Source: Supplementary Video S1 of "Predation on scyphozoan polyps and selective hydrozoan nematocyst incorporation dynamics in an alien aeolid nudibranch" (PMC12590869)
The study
The authors collect nudibranchs (shell-less sea slugs) off Israel, offer them various cnidarians in the laboratory, and examine how they respond to each and whether stinging capsules from the prey are stored in the slug's cerata (dorsal appendages).

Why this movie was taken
It documents close-up behaviour of Caloria militaris with polyps of the jellyfish Rhopilema nomadica. In the short-term trials, slugs 1.5–2.5 cm long, starved 72 h, were put in a 200 ml glass bowl of filtered seawater with a glass slide carrying 13–28 polyps (1–2 mm), and watched under a dissecting microscope for 3 h. Single colour view, no fluorescent marker. A hand-drawn outline in the first frame surrounds a small object, presumably a polyp; the paper does not explain it. No clock or scale bar is visible; frame interval and playback speed are not stated.

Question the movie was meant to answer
How does the nudibranch behave when it encounters a polyp, and what, if anything, happens to the polyp?

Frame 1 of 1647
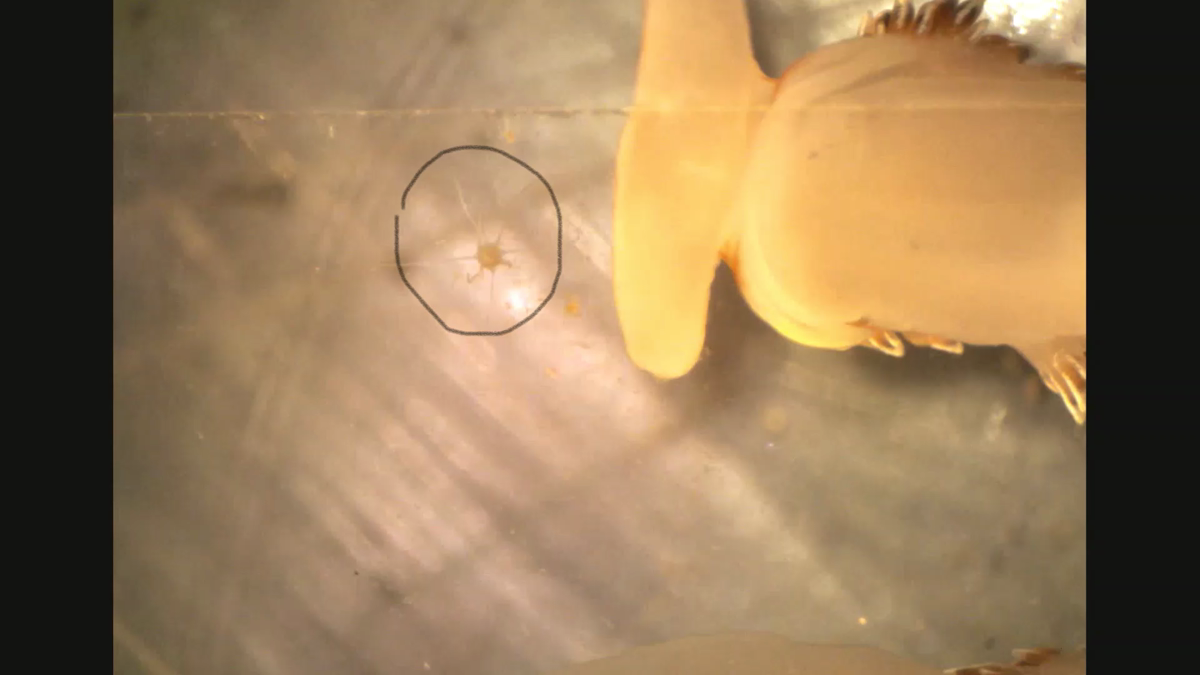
A predator and its possible prey share this scene: the aeolid *Caloria militaris* and a scyphozoan polyp, probably *Rhopilema nomadica*. The slug seems to be seen from below, since its broad, pale foot sole faces us and the cerata show only along its flanks. In front of the foot's rounded leading edge, the head spreads sideways into what are probably the oral tentacles, which in aeolids carry touch and chemical sensors. The mouth is not resolved. Aeolids generally feed with jaws and a radula, and mucus and a resistant epithelium limit stinging. Digestive gland branches run into the cerata, where many species store unfired prey nematocysts in cnidosacs at the tips.

The polyp, marked by the drawn outline, is a small body with a crown of fine tentacles, normally armed with nematocysts for catching plankton and for defence. The test is whether a starved slug detects, attacks, avoids or ignores it, and whether the polyp can deter it.

At this moment the two are not touching. The slug's head faces the polyp across a short gap, but one frame cannot show whether it is tracking it. The polyp's tentacles are spread, two of them long and thin, so it is relaxed and not contracted in alarm. A pale body with cerata at the field's edge is probably a second slug.

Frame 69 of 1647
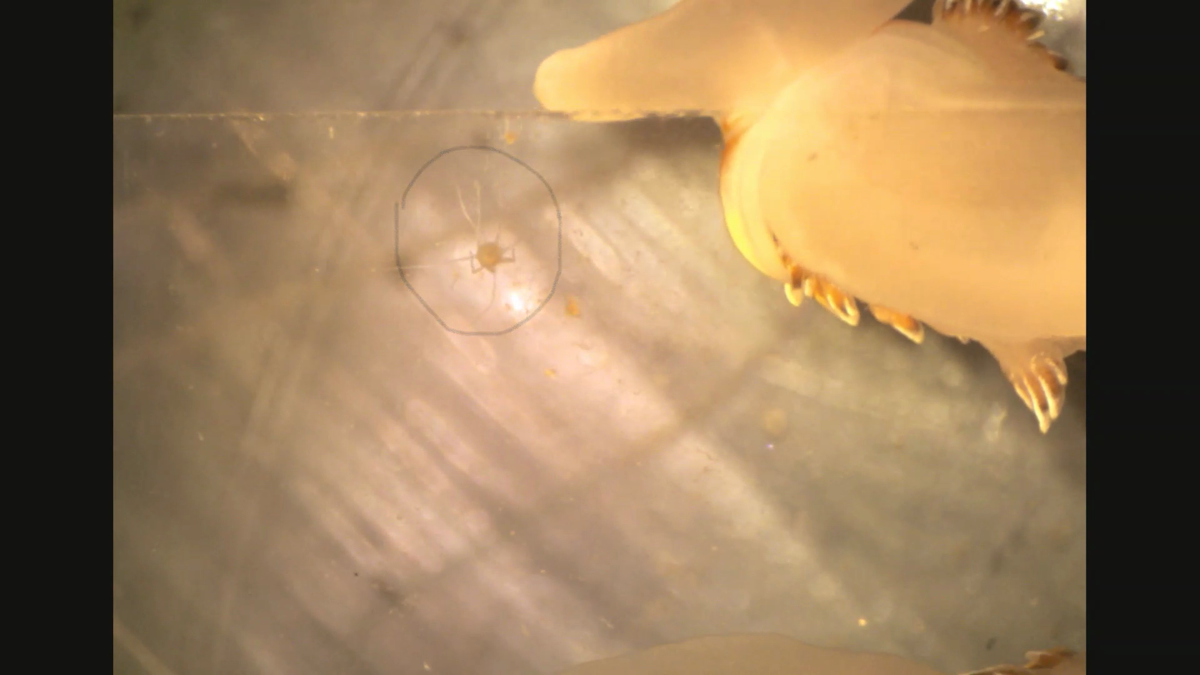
The slug turns its head away without trying to bite. The near side of its head, probably including one oral tentacle, first sweeps forward until its tip comes very close to the polyp, then continues past it and away as the front of the foot turns too, bringing more of the flank cerata into view. Uneven contraction of the body-wall muscles, acting against internal fluid, probably drives this turn.

The tip may be sampling chemical or touch cues on the way, but contact with the fine polyp tentacles cannot be resolved. The sweep is smooth, with no abrupt shortening or recoil, so it looks more like exploratory head-swinging than a sting-triggered withdrawal, although mild avoidance remains possible.

The polyp stays attached and intact. Some of its short tentacles are bent differently, through their own contraction or water stirred by the slug, but its long ones remain extended, so there is no general alarm contraction.

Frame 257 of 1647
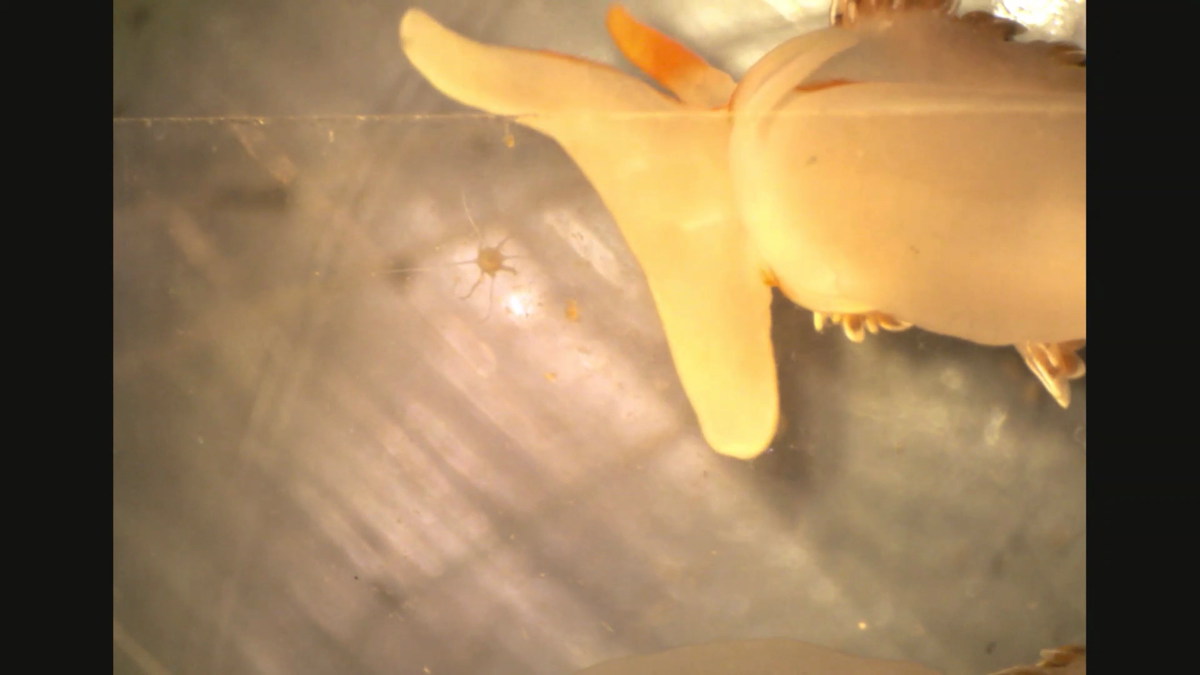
The slug reverses its turn and brings its head back to face the polyp, which weakens the avoidance reading and favours exploratory searching. After staying turned away at first, the head swings back smoothly. The near oral tentacle passes in front of the polyp without visibly touching its body, and both tentacles end splayed to either side of the head. The foot's front edge rotates but barely advances, so the head is scanning rather than the whole animal crawling in.

Spreading the paired tentacles probably lets the slug compare touch and chemical cues across a wide front, with body-wall muscles steering the fluid-supported head. The slender, strongly pigmented projection now visible behind the head is probably a rhinophore, a chemosensory organ on its upper side. No bite or lunge follows, so detection of the polyp remains unproven.

The polyp stays attached with its tentacles spread. Several short ones have straightened outward, by active extension or water movement, showing no lasting alarm contraction.

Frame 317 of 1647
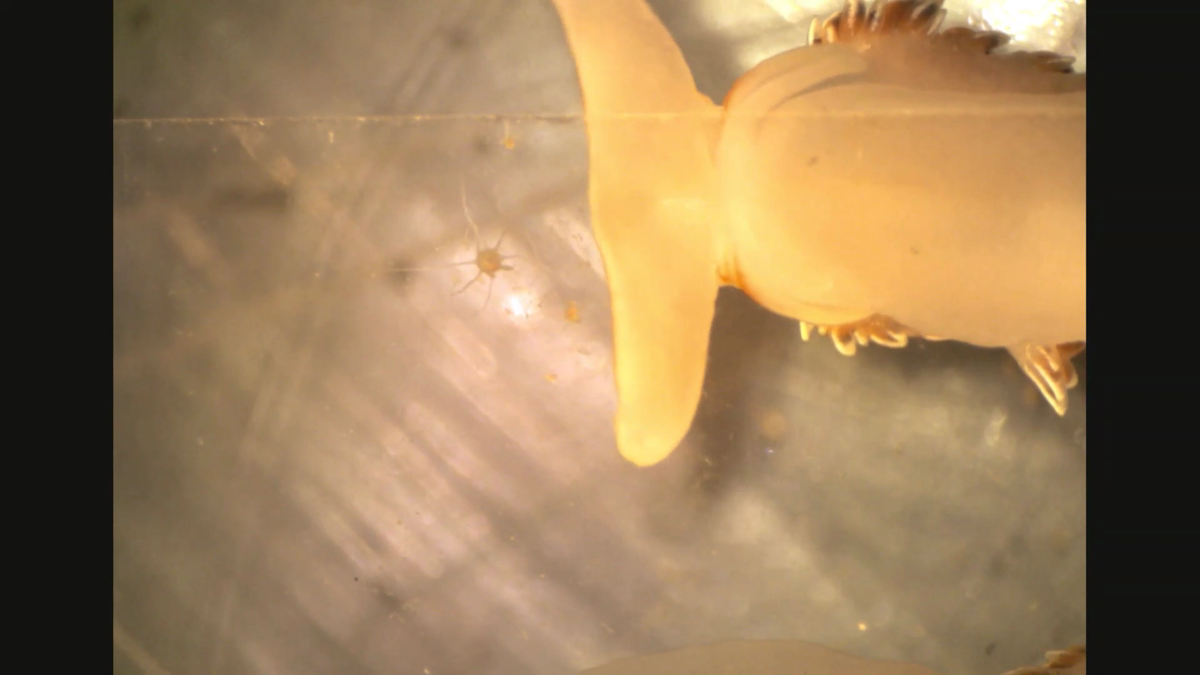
The slug now squares its head to the polyp, still scanning rather than striking. The head first carries its earlier turn slightly further, as the trailing oral tentacle lengthens a little. It then reverses: that tentacle swings forward while the opposite one sweeps back and out of view, until the two form a nearly straight bar across the body axis. The foot's front edge creeps forward only slightly, so most of the movement is bending at the neck, probably by alternating contraction of body-wall muscles on the two sides.

The repeated side-to-side swing could let the slug compare cues across its path, but the polyp remains beyond the head's edge, with no visible contact, bite or recoil. Orientation toward prey is possible; undirected searching would look the same.

The polyp stays attached and open. One long tentacle remains extended, while the other is no longer clearly visible. It may have shortened or left focus; either way, the crown as a whole has not contracted.

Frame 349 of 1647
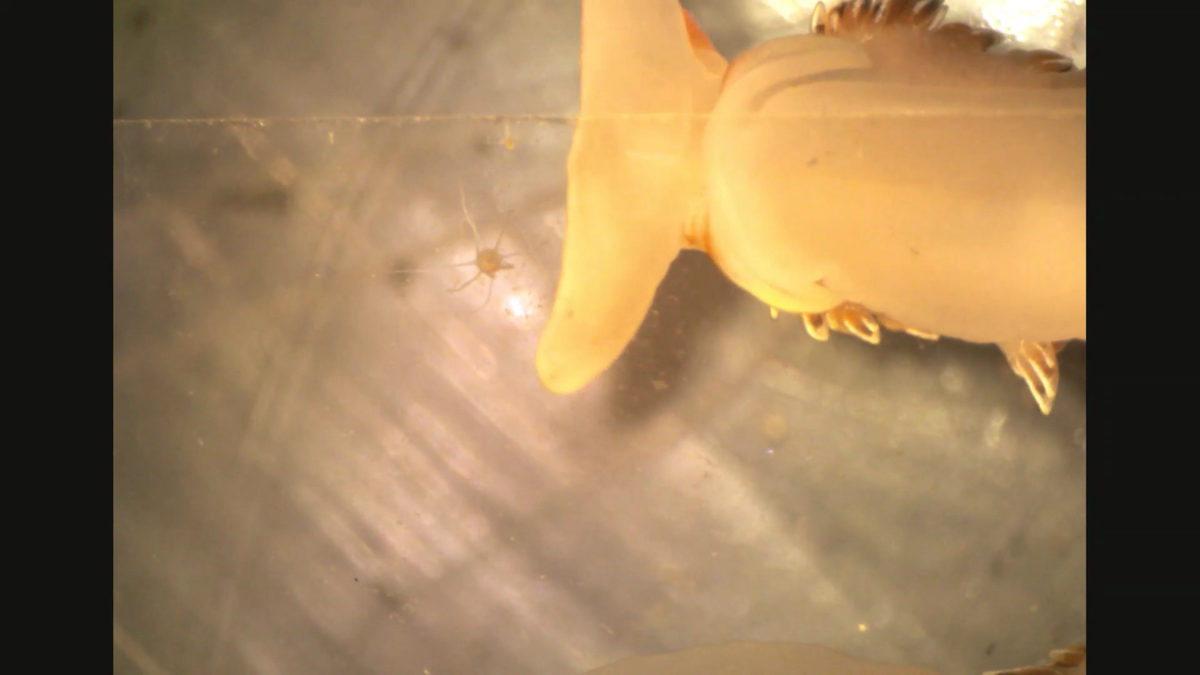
The slug brings its near oral tentacle round toward the polyp, narrowing the gap without touching it. That tentacle sweeps forward and bends inward, faster toward the end, until its tip lies ahead of the rest of the head and just to one side of the polyp. The opposite tentacle swings back, so the head is again pivoting at the neck, probably through stronger contraction of body-wall muscle on one side. The foot's leading edge also creeps forward a little, so slight crawling adds to the swing.

This brings chemosensory and touch-sensitive skin closer to the polyp, but the same sweep earlier carried the head past it, so scanning explains this as well as prey tracking does. The mouth makes no visible lunge.

The polyp keeps its crown open and its long tentacle extended, as expected if nothing has touched it. A faint thread on its far side may be the second long tentacle, favouring loss of focus over shortening earlier.

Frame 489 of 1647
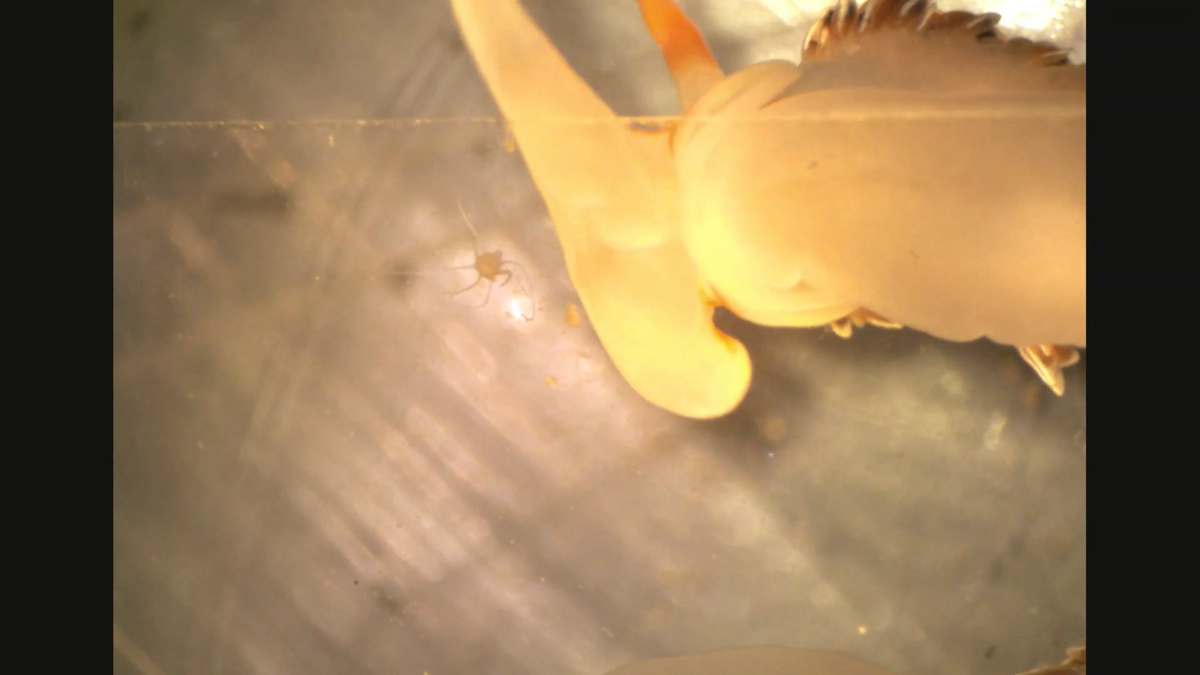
The slug has probably been stung. Its near oral tentacle completes the inward sweep and its tip slides over the polyp's body (frames 364–376), the first probable contact. The tip then almost stops just beyond the crown for about ten frames before the tentacle suddenly shortens, within about ten more, to a blunt stub drawn back against the foot. Unlike the earlier smooth swings, this abrupt recoil fits a defensive reflex in which sensory nerves trigger the tentacle's longitudinal muscles. The pause means the reflex did not follow instantly on touching the body: it may be a slow response to nematocysts fired in passing, or to polyp tentacles still trailing on the skin. Discharge cannot be seen, and touch or chemical cues alone could also produce withdrawal.

Recovery is slower: the tentacle gradually lengthens again, probably as body fluid refills it and its muscles relax, but it points back beside the foot with its tip curled. The head pivots, bringing the opposite tentacle forward, and the foot does not retreat. A pale transverse fold on the head's underside is probably the mouth region; no bite is seen.

The polyp stays attached. As the tip leaves, its crown leans the same way, exposing its narrow stalk, and its long tentacle hooks over; it is upright with that tentacle straight once the slug has recoiled. Clinging tentacles or dragged water could pull it over, and it could also bend actively.

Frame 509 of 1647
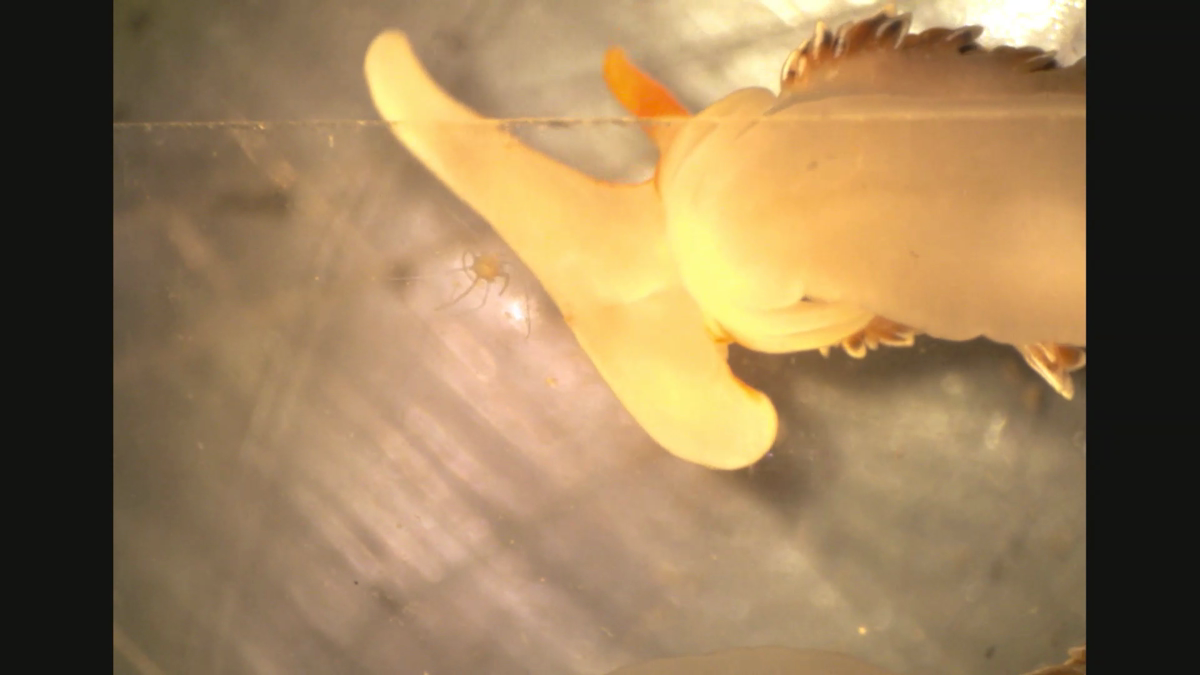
The slug comes back toward the polyp soon after its recoil, so the probable sting did not drive it away. The opposite oral tentacle swings smoothly forward until its tip is in view, while the foot's leading edge creeps ahead, bringing the flank of the head close to the polyp's crown. Body-wall muscle probably pivots the head as pedal crawling adds a small advance. The recoiled tentacle stays bent back, perhaps still guarded, although the pivot alone would help hold it there.

The approach brings the presumed mouth region nearer, but there is no lunge or bite. Contact with a fine polyp tentacle beside the head cannot be resolved, and no new recoil follows, so renewed searching is as likely as attack.

The polyp remains attached with its body unchanged. The long tentacle on the side of the advancing oral tentacle fades and now appears short and hooked, probably through contraction or bending, though focus could contribute. Other tentacles stay spread, so the response still looks local.

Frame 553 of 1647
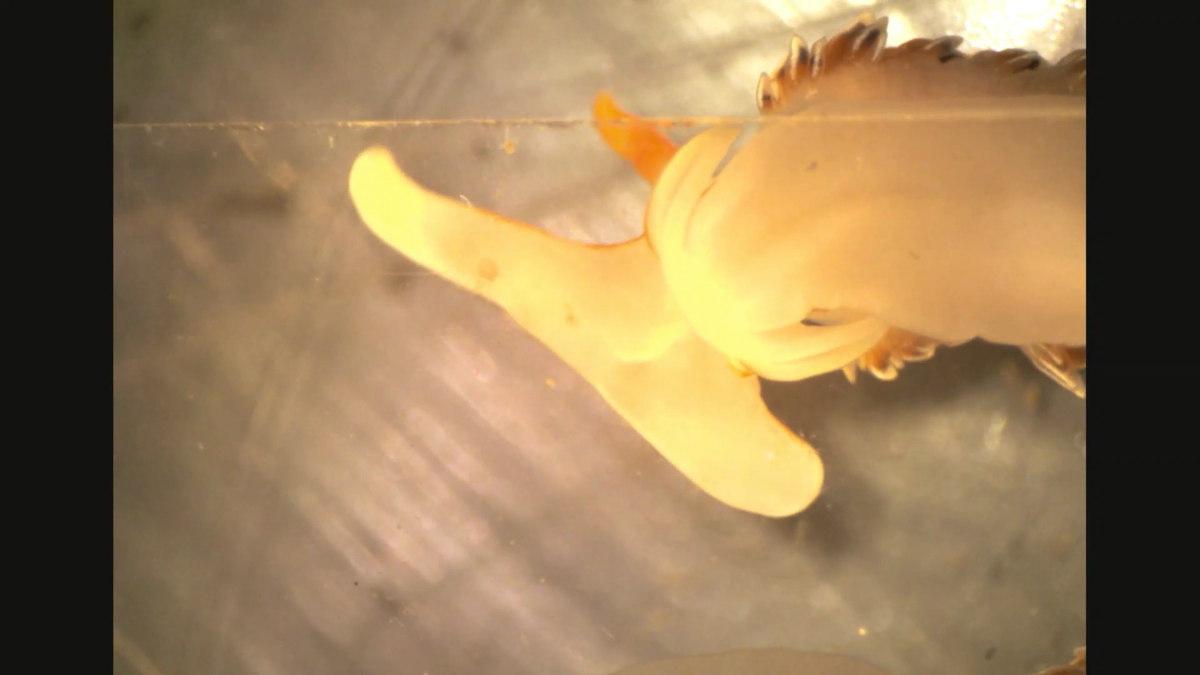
The slug now brings its head over the polyp without recoiling. The forward oral tentacle's edge first reaches the polyp, hovers there briefly, then slides past it more quickly, until the polyp's body shows as a small round spot within the outline of that tentacle, toward its base. Contact is likely, but overlap in this view does not prove it. The foot creeps forward only a little and folds at its leading edge, so pivoting of the head, probably by body-wall muscle, does most of the work.

If they are touching, the lack of withdrawal suggests that this skin is protected by mucus, or that few nematocysts fire; it makes a strong deterrent sting earlier less certain. The presumed mouth fold remains to one side of the polyp, with no visible bite.

The polyp's body has not shifted, so it is still attached. Most of its crown is no longer visible, and whether its tentacles contracted, were pressed flat or are masked by the slug cannot be told.

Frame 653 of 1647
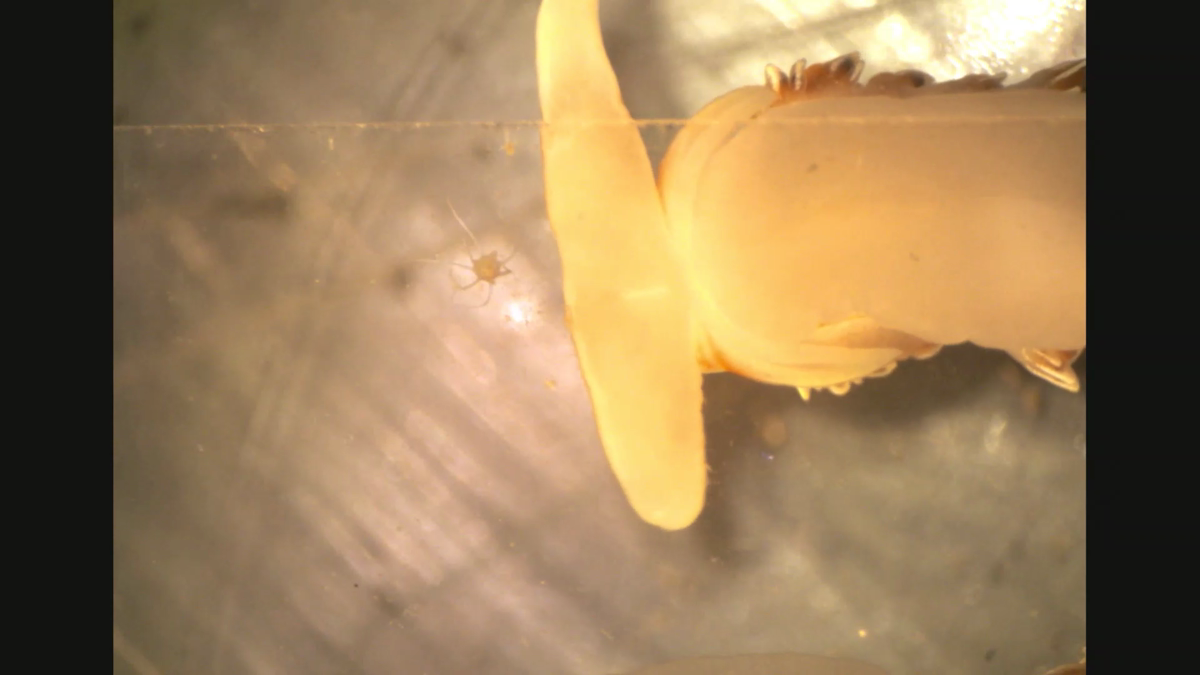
The slug snatches its head off the polyp in a second rapid withdrawal, and the polyp survives. Almost as soon as the interval begins (frames 556–562), the forward oral tentacle jerks clear at about the speed of the earlier recoil and becomes somewhat shorter, though it does not collapse into a stub. This suggests a milder form of the same defensive reflex, probably triggered by nematocysts or sticky polyp tentacles, although touch alone could do it and no discharge can be seen. The head then pauses and pivots more gradually until its oral tentacles form a nearly straight bar across the body again, and the foot's front edge smooths out with little retreat, so the alarm passes into renewed scanning. The presumed mouth fold stays closed-looking and never visibly reaches the polyp.

The polyp is still attached at the same spot, with its body apparently whole. As the head pulls away, fine strands, probably polyp tentacles, reach across the gap to the slug's edge, and the polyp briefly leans that way with its stalk showing before it rights itself. That fits tentacles clinging to the skin and being stretched. Most arms look short when first uncovered, then a long tentacle becomes clear again, probably as the polyp relaxes. The crown's earlier disappearance was therefore temporary: masking, flattening or contraction, not loss to the slug.

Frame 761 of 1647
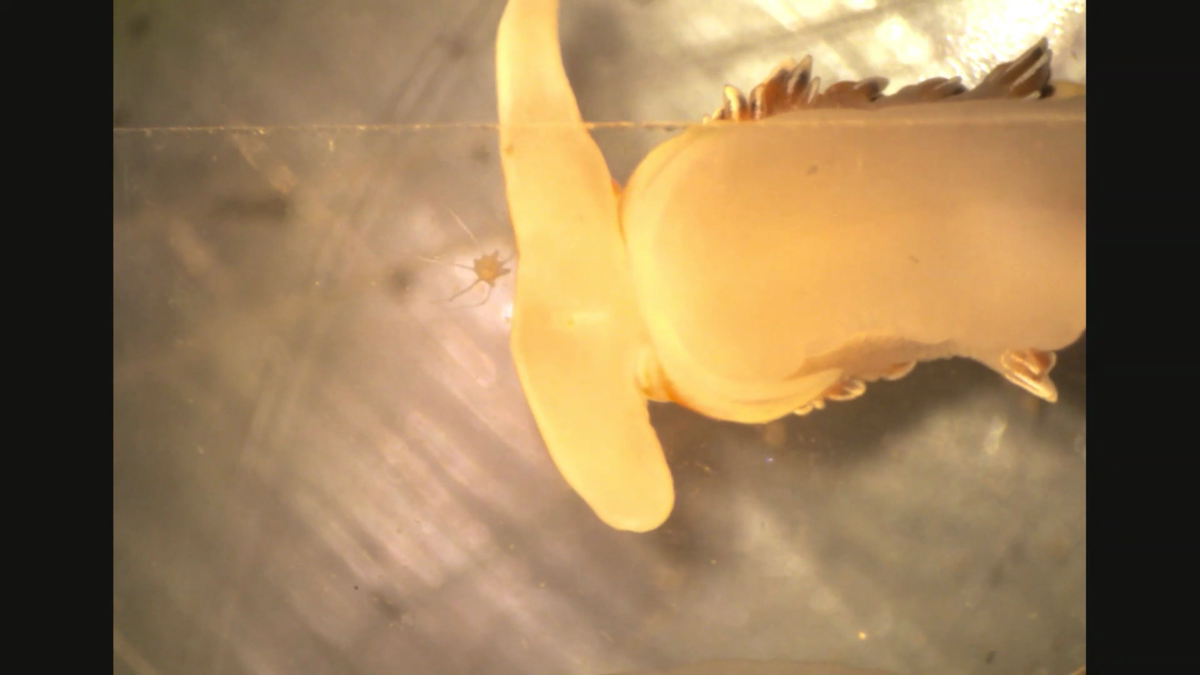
The slug now crawls toward the polyp again, so the earlier recoil and head-over-polyp contact have not made it leave. It first tips its head fairly quickly, one oral tentacle forward and the other back, then slowly swings partway back while the foot's leading edge keeps creeping ahead. This time more of the approach comes from the foot, which in aeolids generally glides on cilia over a mucus film, with body-wall muscle steering the head.

The front margin of the head now lies at the polyp's nearest tentacles. Light contact is possible, but neither oral tentacle shortens and the head does not pull back, which suggests little or no effective stinging. The presumed mouth fold has come closer yet remains well back from the polyp, and it does not open visibly. Close investigation or chance passage both remain possible.

The polyp stays attached and whole. Its tentacles on the far side are extended, consistent with recovery from the earlier disturbance, while those facing the slug look short.

